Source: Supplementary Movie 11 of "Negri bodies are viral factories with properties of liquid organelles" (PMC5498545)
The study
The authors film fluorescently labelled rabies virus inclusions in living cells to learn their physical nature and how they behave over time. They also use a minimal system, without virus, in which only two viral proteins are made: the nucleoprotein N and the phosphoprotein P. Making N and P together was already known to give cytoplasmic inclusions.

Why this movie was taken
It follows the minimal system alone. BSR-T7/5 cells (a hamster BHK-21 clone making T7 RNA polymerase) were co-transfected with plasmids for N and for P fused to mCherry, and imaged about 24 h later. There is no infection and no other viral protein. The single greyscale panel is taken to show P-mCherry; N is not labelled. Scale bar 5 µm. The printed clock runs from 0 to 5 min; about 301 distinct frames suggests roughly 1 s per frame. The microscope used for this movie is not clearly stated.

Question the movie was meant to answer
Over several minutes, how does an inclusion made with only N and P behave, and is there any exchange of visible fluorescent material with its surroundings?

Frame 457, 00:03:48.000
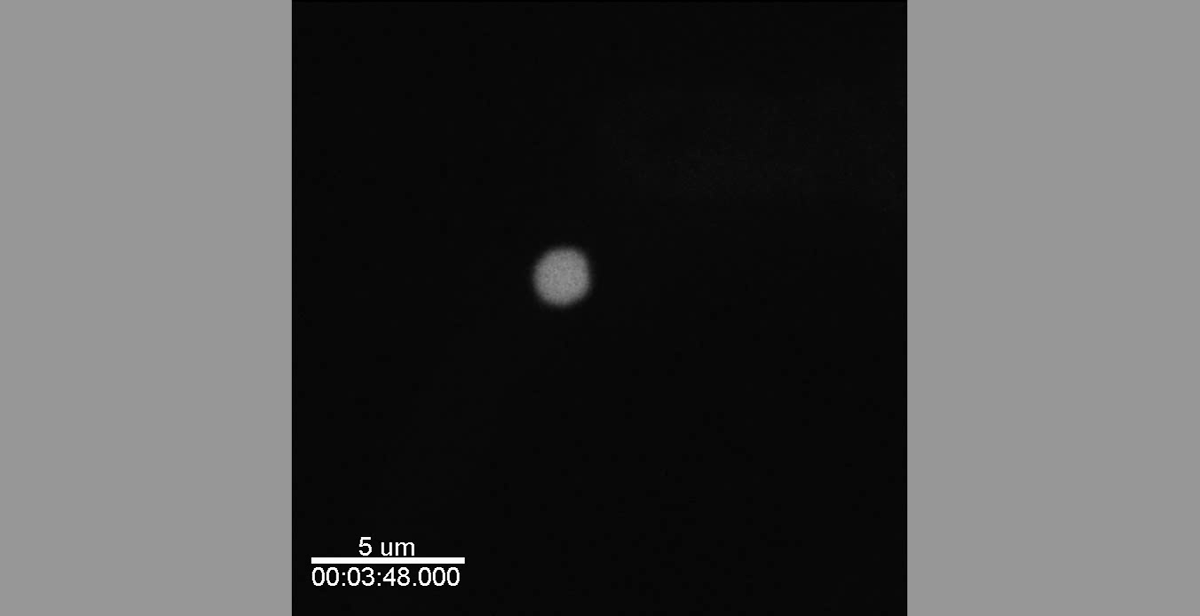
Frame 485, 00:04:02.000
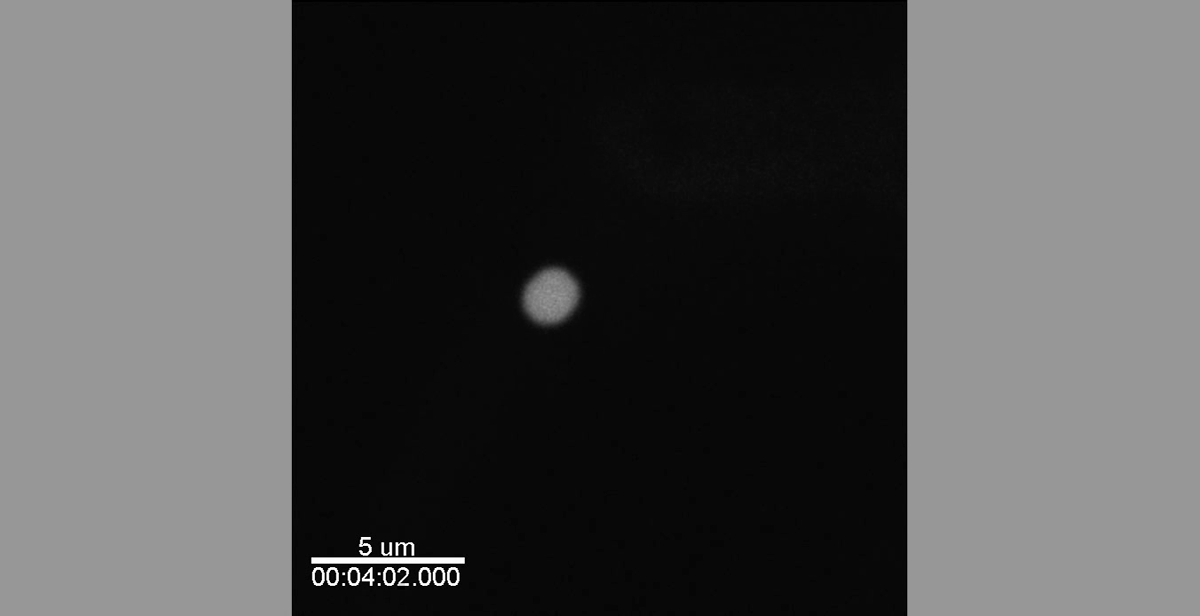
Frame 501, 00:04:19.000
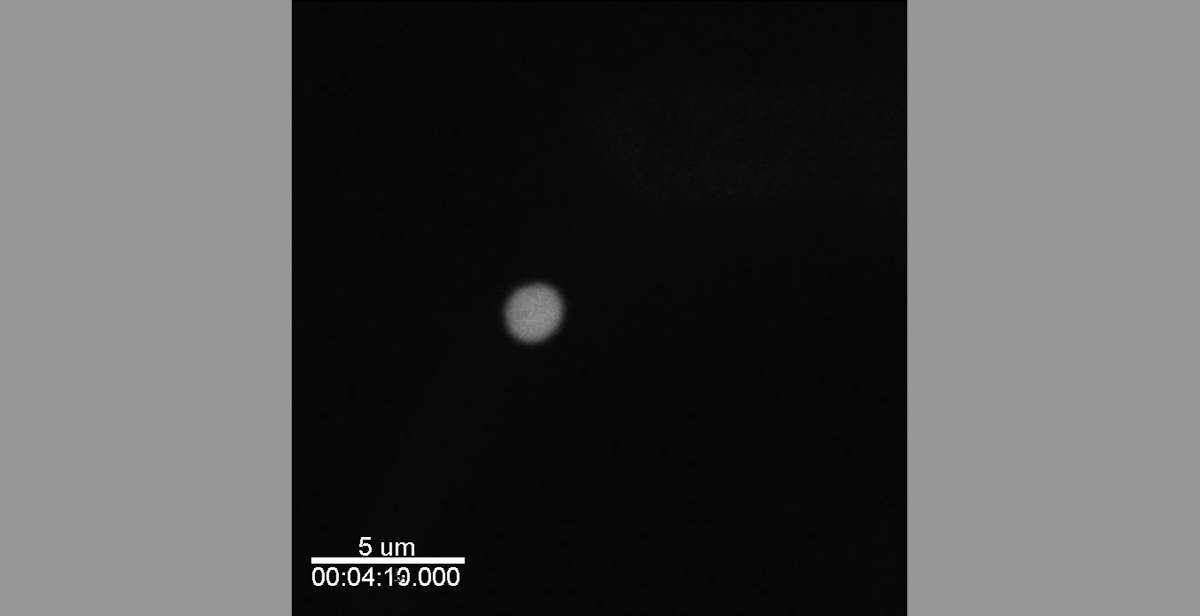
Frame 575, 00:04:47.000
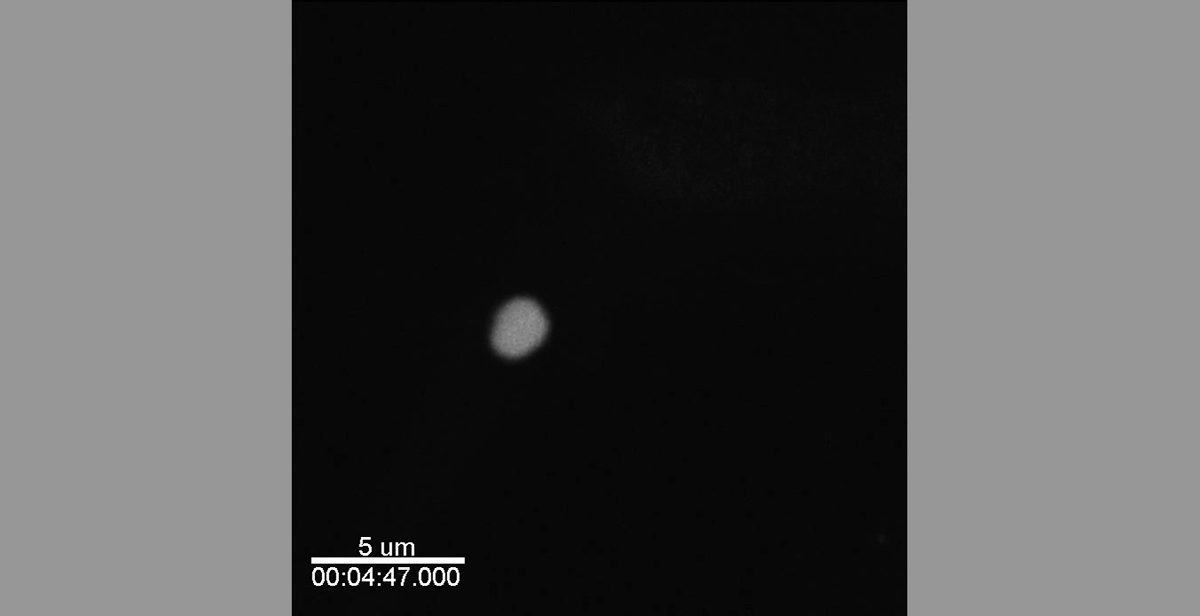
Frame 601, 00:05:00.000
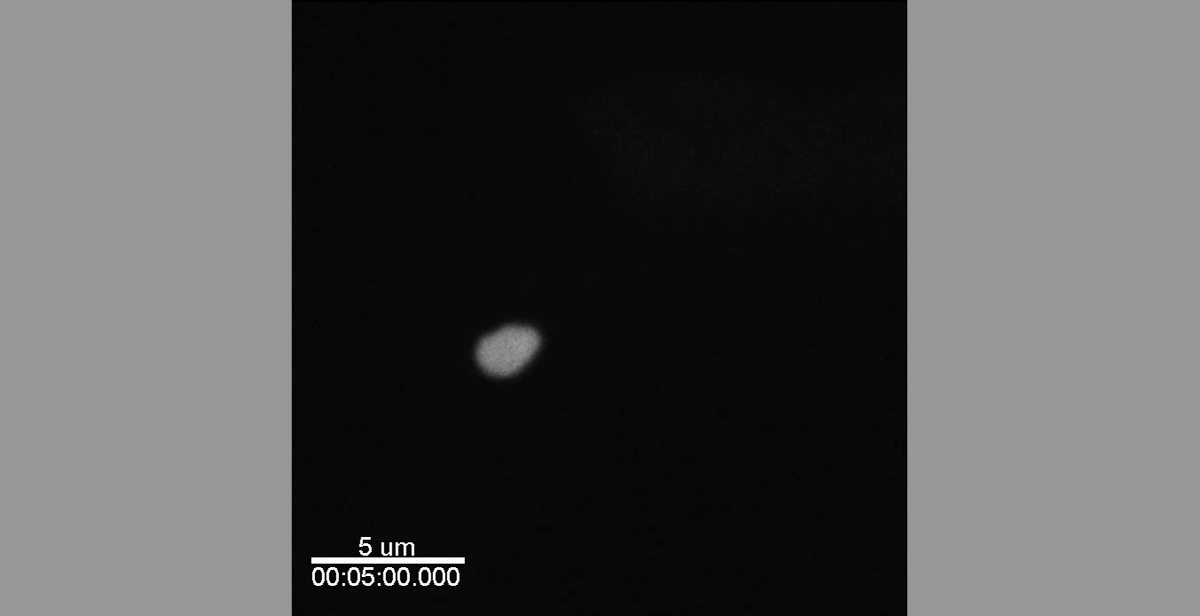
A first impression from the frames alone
The N-P inclusion stays elongated for about 18 s, and its long axis turns away from the process while one flank stays dented. Frames: at 4:47 the inclusion is a steep oval, roughly parallel to the process. By 4:51 its long axis has turned by an estimated 25 degrees or more toward the transverse direction. At 4:51 and 5:00 it is about 50% longer than wide, with a shallow dent on the same flank, the one away from the cell body, while its centre keeps moving along the process. Inference: two parallel process walls should align the body with the process, so an oblique axis with a persistent local dent fits a discrete object better, such as a filament bundle, an organelle or a membrane fold. Other possibilities are adhesion (wetting) to such a surface, or local stiffening that keeps the shape. Earlier rounding took 3-9 s, so this hold is the best place in the movie to separate continued load from a change in the material. The dent is shallow and the process outline is faint, so confidence is moderate.

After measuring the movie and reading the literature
A viral protein droplet flattened near cell's edge
A droplet made of two rabies virus proteins becomes a slanted oval as it enters a thin arm of the cell and stays oval until filming stops, as it did twice before when close to the same edge, but no lasting dent was found.

What cannot be decided comes first. Only P is labelled, in one plane, in one inclusion, and the film ends before release. What presses on the inclusion, and whether its material changes, are untested.

What is seen: the inclusion drifts towards a thin process and turns oval. Axial ratio is above 1.2 in all 19 frames from 282 to 300 s and above 1.3 in all 13 from 288 s. The long axis swings from 66 to 28 degrees within about 4 s and then holds at 21-31 degrees. Focus is normal. It mainly narrows, from 1.83 to 1.45 um, with little lengthening.

The reported dent does not survive as a lasting feature. It exceeds the 95th percentile of round frames in 3 of 13 frames, and averaged contours are convex in 3 of 3 groups. Against this, the lowest curvature lies on the same flank in 10 of 13 frames, and 8 of 13 depths exceed a simulated ellipse's 95th percentile, as 43 of 192 round frames also do. A repeatedly flat flank is the fair description.

The argument from two parallel walls does not hold, because the process flares there: the right outline turns from 21-33 degrees above the inclusion to 58-63 degrees below it. A test of the boundary explanation came out for it. All three long elongation episodes occur within a median 0.2-0.3 um of that outline; 26 of 30 frames closer than 0.3 um are elongated, against 25 of 271 others. The link holds with the distance of the centre (rank correlation -0.55 to -0.57, none of the time shifts as strong) and, more weakly, in focus only (-0.44 to -0.45). Against it, 26 of 66 frames closer than 0.4 um are not elongated, the axis at 184-199 s is 27 degrees off the near outline, and a left gap of 0.7-0.9 um remains at the end. Structure along the edge may therefore do the pressing. The two earlier episodes are mostly out of focus.

The hold is not exceptional: an earlier episode lasted 16 s, and inclusions in 3 of 3 other movies show elongation, though their edge distance was not tested.

The source paper uses this movie only for absence of ejection, but already states that Negri bodies deform reversibly at a barrier. Figures 2 and 6 and Supplementary Figures 6-8 show no shape dynamics of N-P inclusions beyond that. Elongated stress granules shaped by microtubules are published. What is left is one undescribed instance of a known behaviour. 3D imaging with membrane and filament labels, followed past release, would decide the cause.

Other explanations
Discrete unseen object (filament bundle, organelle, membrane fold) or adhesion to one: about 25%. For: the left gap, one flank flat in 10 of 13 frames, indentations at 191 and 214 s. Against: no persistent dent in averaged contours (3 of 3 convex); elongation tracks the outline. It may act together with the boundary.
Rigid flattened body turning: about 8%. For: narrowing with little lengthening, and one plane only. Against: concave shapes at 191 and 214 s come and go, though defocused.
Local stiffening or ageing: about 4%. For: shape held to the end, and single FRAP curves of N-P inclusions vary widely, some recovering only about 0.2-0.4 in 2 min. Against: no release to time; an earlier episode lasted 16 s and then rounded.
Imaging artefact: about 3% for the final elongation (focus normal). More likely for part of the earlier two episodes, which are mostly defocused, and for single-frame dents.

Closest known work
Nearest: PMC5498545 (source, opened): reversible deformation of Negri bodies at a barrier in infected cells. Left as new: only that one N-P inclusion without other viral proteins does so near a process mouth.
PMC9106579 (passages opened): elongated stress granules match elliptical gaps in the microtubule network; anisotropic forces and filament adhesion proposed. Same idea; different condensate, fixed cells, no time course.
PMC10191439 (passages opened): live stress granules have a nonspherical base shape and bending rigidity. Different condensate, no confinement.
PMC9767369 (passages opened): N-P condensates by FRAP, some N0-P droplets slow and less spherical in vitro; no in-cell deformation in the passages read.
PMC7512546 and PMC13039813: abstracts only.

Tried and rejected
First contour run caught the scale bar, redone. First wall trace lost the right outline, redone. First tracking of other movies crashed, fixed. My first report placed the 191 and 214 s indentations in open cytoplasm without measuring it; that was wrong, since in those episodes the right gap is 0.2-0.44 um. Rejected: defocus of the last episode, repeated frames, steady motion, persistent deep dent, squeezing between two parallel walls. Not excluded: turning, ageing, a very shallow dent.

